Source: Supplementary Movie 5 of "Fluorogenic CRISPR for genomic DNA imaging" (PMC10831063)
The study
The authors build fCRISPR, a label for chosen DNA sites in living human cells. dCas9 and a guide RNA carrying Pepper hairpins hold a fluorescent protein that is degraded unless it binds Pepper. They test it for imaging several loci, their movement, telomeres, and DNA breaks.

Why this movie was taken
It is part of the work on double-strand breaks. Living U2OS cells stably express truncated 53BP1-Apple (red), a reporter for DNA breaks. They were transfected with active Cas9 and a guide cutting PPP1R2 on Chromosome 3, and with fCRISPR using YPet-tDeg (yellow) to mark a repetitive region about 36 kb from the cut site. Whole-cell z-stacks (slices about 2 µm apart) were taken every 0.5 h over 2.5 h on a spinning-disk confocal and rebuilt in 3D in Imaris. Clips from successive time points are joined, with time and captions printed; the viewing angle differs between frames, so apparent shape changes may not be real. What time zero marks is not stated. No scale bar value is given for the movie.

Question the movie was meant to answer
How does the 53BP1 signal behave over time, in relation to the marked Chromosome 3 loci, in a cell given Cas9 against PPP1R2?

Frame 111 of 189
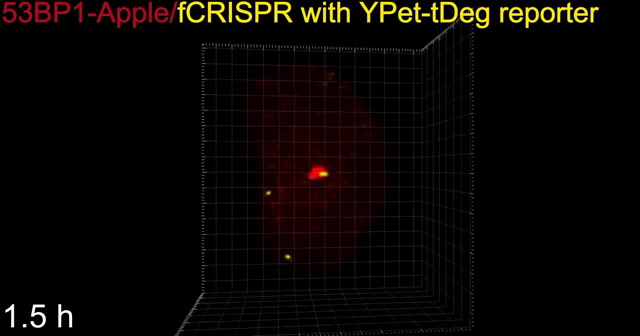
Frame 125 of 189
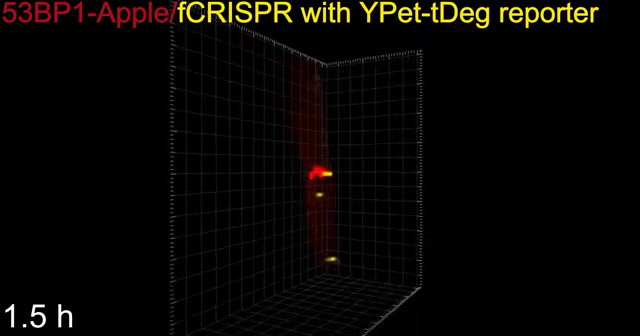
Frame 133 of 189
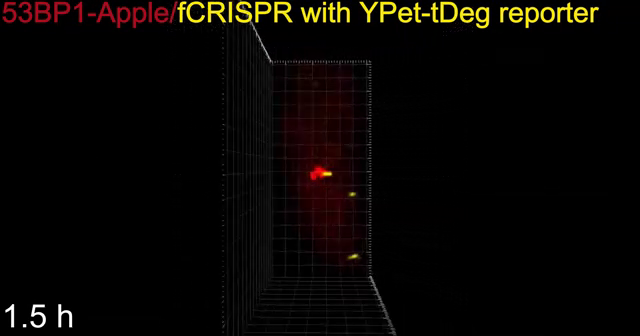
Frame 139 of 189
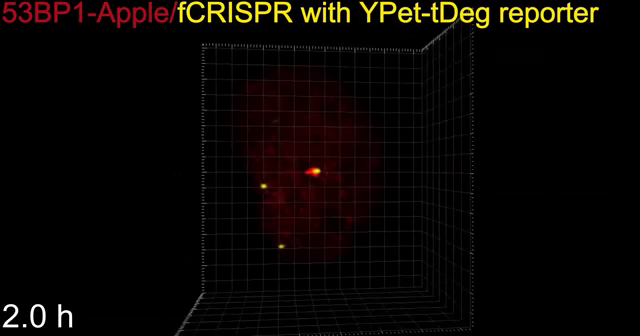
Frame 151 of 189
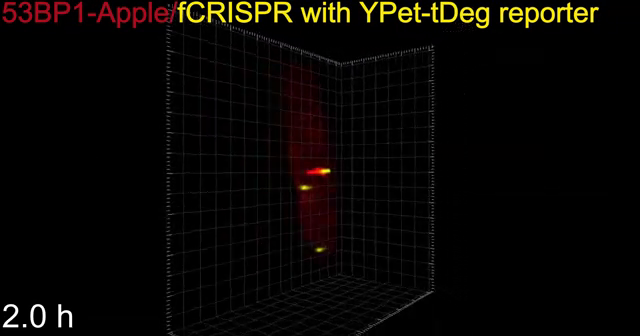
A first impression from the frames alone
The nucleus contracts progressively before and during 53BP1 clearance. Seen: the reconstruction box is drawn alike in all six face-on views. By my hand reading, nuclear length is steady to 1.0 h, slightly shorter at 1.5 h, roughly 5-8% below the start at 2.0 h, and about 17% below at 2.5 h. The distance between the two peripheral loci follows the same course: about 140, 141, 136, 133, 125 and 107 close-up pixels. The earlier notes placed the contraction only between 2.0 and 2.5 h. A gradual onset makes one wrongly scaled last stack less likely. Edge-on views show no obvious thickening, although slices about 2 µm apart could miss it. Inference: the nucleus may be losing volume or compacting, through cell retraction, approach to mitosis, phototoxic stress, or rising osmolarity as medium evaporates. The diffuse 53BP1-Apple pool does not brighten as simple concentration would predict, but display and bleaching are unknown.

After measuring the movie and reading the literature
A nucleus shrinks as its repair spot vanishes
In one filmed cell the nucleus, including the spacing of three marked chromosome sites, shrank by roughly a fifth in length scale over the same half hour in which the DNA-repair spot disappeared, whereas two other filmed cells lost repair spots four times without a comparable shrinkage in the same interval.

Three needed tests cannot be run from this material: raw voxel sizes, neighbouring nuclei, and an independent DNA or cell-outline channel. So the cause is untested, and a wrongly scaled last stack remains possible, at about one in four.

What is seen is one nucleus becoming smaller. The reconstruction grid is drawn identically at every time point. Against it the nuclear area is stable to 1.5 h, 8% lower at 2.0 h and 32% lower at 2.5 h. The spacing of the three Chromosome 3 sites gives a check that does not rest on the nuclear edge. Solved in depth from the rotating clips, all three distances fall by 15-22% between 2.0 and 2.5 h. Tilt cannot do that. The authors' flat projection of the same cell shows the same step.

The gradual course is not established. There is no general contraction at 1.5 h, and the 2.0 h change in area is within the drift of other nuclei. The large change shares a single half-hour interval with the last loss of 53BP1, so neither can be placed first.

Is shrinkage tied to repair? In two other cells, 53BP1 clears at four captioned times with area changes of -2 to +3%. One is not a clean negative: Movie 6 lost about 11% of its area in the interval before its 7 h clearance, and two of its three locus distances had fallen by then while the third had not. The tally is therefore one uniform contraction in five clearances, one cell in three. Both nuclei followed for 7 h end about 17% smaller in area, while the Movie 8 nucleus grows slightly over 3.5 h.

Several measurements lean against a real contraction. The site triangle at 2.5 h is nearly an exact reduced copy of that at 0 h, site images are shorter, and the diffuse red signal falls where concentration should raise it. Each has an answer: three points are few, equally short site images occur earlier, and display brightness is not preserved. None is decisive.

The simplest reading is an ordinary contraction from loosened attachment, altered tension, medium concentration or imaging stress; which one is inference. Nuclear volume loss under such conditions is known. Mitotic approach is not supported by the smooth texture.

The source shows the smaller nucleus in Supplementary Fig. 16a, but I found no comment on it in legends, keyword passages or the focal-plane exchange with reviewers. What remains is a caution about one exemplar cell, and raw stacks would settle whether it holds.

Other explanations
1. Last stack at a different scale, crop or resize, about 25%. FOR: the projected 2.5 h triangle is the 0 h triangle at scale 0.765 with 0.25 px residual (three points only); spot height falls from about 4.0 to 3.0 px. AGAINST: single spots at 0.5 and 1.5 h already measure 2.8-2.9 px; axial spot length is not reduced (8.1 px, against 8.1-9.3 at 0.5-2.0 h, though 6.3 at 0 h); Supp. Fig. 16a agrees, but could inherit the error.
2. Mitotic approach, about 5%. FOR: one locus is a doublet at 0.5 h, possibly sisters. AGAINST: smooth texture, no visible condensation, no visible thickening. No DNA marker, so untested.
3. Contraction that promotes, or follows from, 53BP1 clearance, about 5%. FOR: same half-hour; Movie 6 shrinks in the interval before its 7 h clearance. AGAINST: no area loss above 2% at 4 of 4 other clearances.
4. Dimming, threshold or focus artefact, about 5%. AGAINST: locus distances do not use the nuclear threshold and all three loci remain visible.
5. Tilt: excluded by 3D distances.
6. Different cell: unlikely; locus pattern and outline persist.

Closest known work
Nearest opened: PMC10850064 (N2FXm; passages). Same: rapid nuclear volume loss in live adherent cells, on detachment, reduced cytoskeletal force and hyperosmotic shock. Differs: imposed perturbations, no break or 53BP1. Left as new: only that one Cas9-treated nucleus contracted, unprovoked as far as stated, in the interval scored as 53BP1 resolution.
PMC5855741 (one passage opened): live 53BP1-GFP foci in irradiated U2OS over 75 min, nuclear area was gathered; no shrinkage statement in the passage returned.
Not opened, openings from search only: PMC6973338, hyperosmotic sucrose shrinks HL-60/S4 cells to about 2/3 volume; PMC10338514, inward nuclear fluctuations in late G2 and early prophase; PMC12738901, light-induced stress including cell-size changes; PMC12664897, Cas9 repair-focus time course at a chosen locus.

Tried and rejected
Grid comparison: drawing scale identical, but this cannot exclude wrong input voxel size. Spot size as an internal ruler: undecided. Diffuse intensity as a concentration measure: rejected. Edge-on width as volume: too coarse. First pass on Movie 8 took its caption for spots; checks replace it. A check on Movie 6: 45 of 484 points missing, rms 1.4 px, and at 6-7 h spots are listed in another left-to-right order, which I re-matched before comparing. Movie 7's 7 h outline is partly mis-segmented. Movies 1-4 were not opened: by their descriptions they last about 10-15 s (34 shots at 300 ms, 128 at 117 ms) and cannot test this. My first draft said three other cells lost repair spots without shrinking; it is two cells and four events, now corrected.

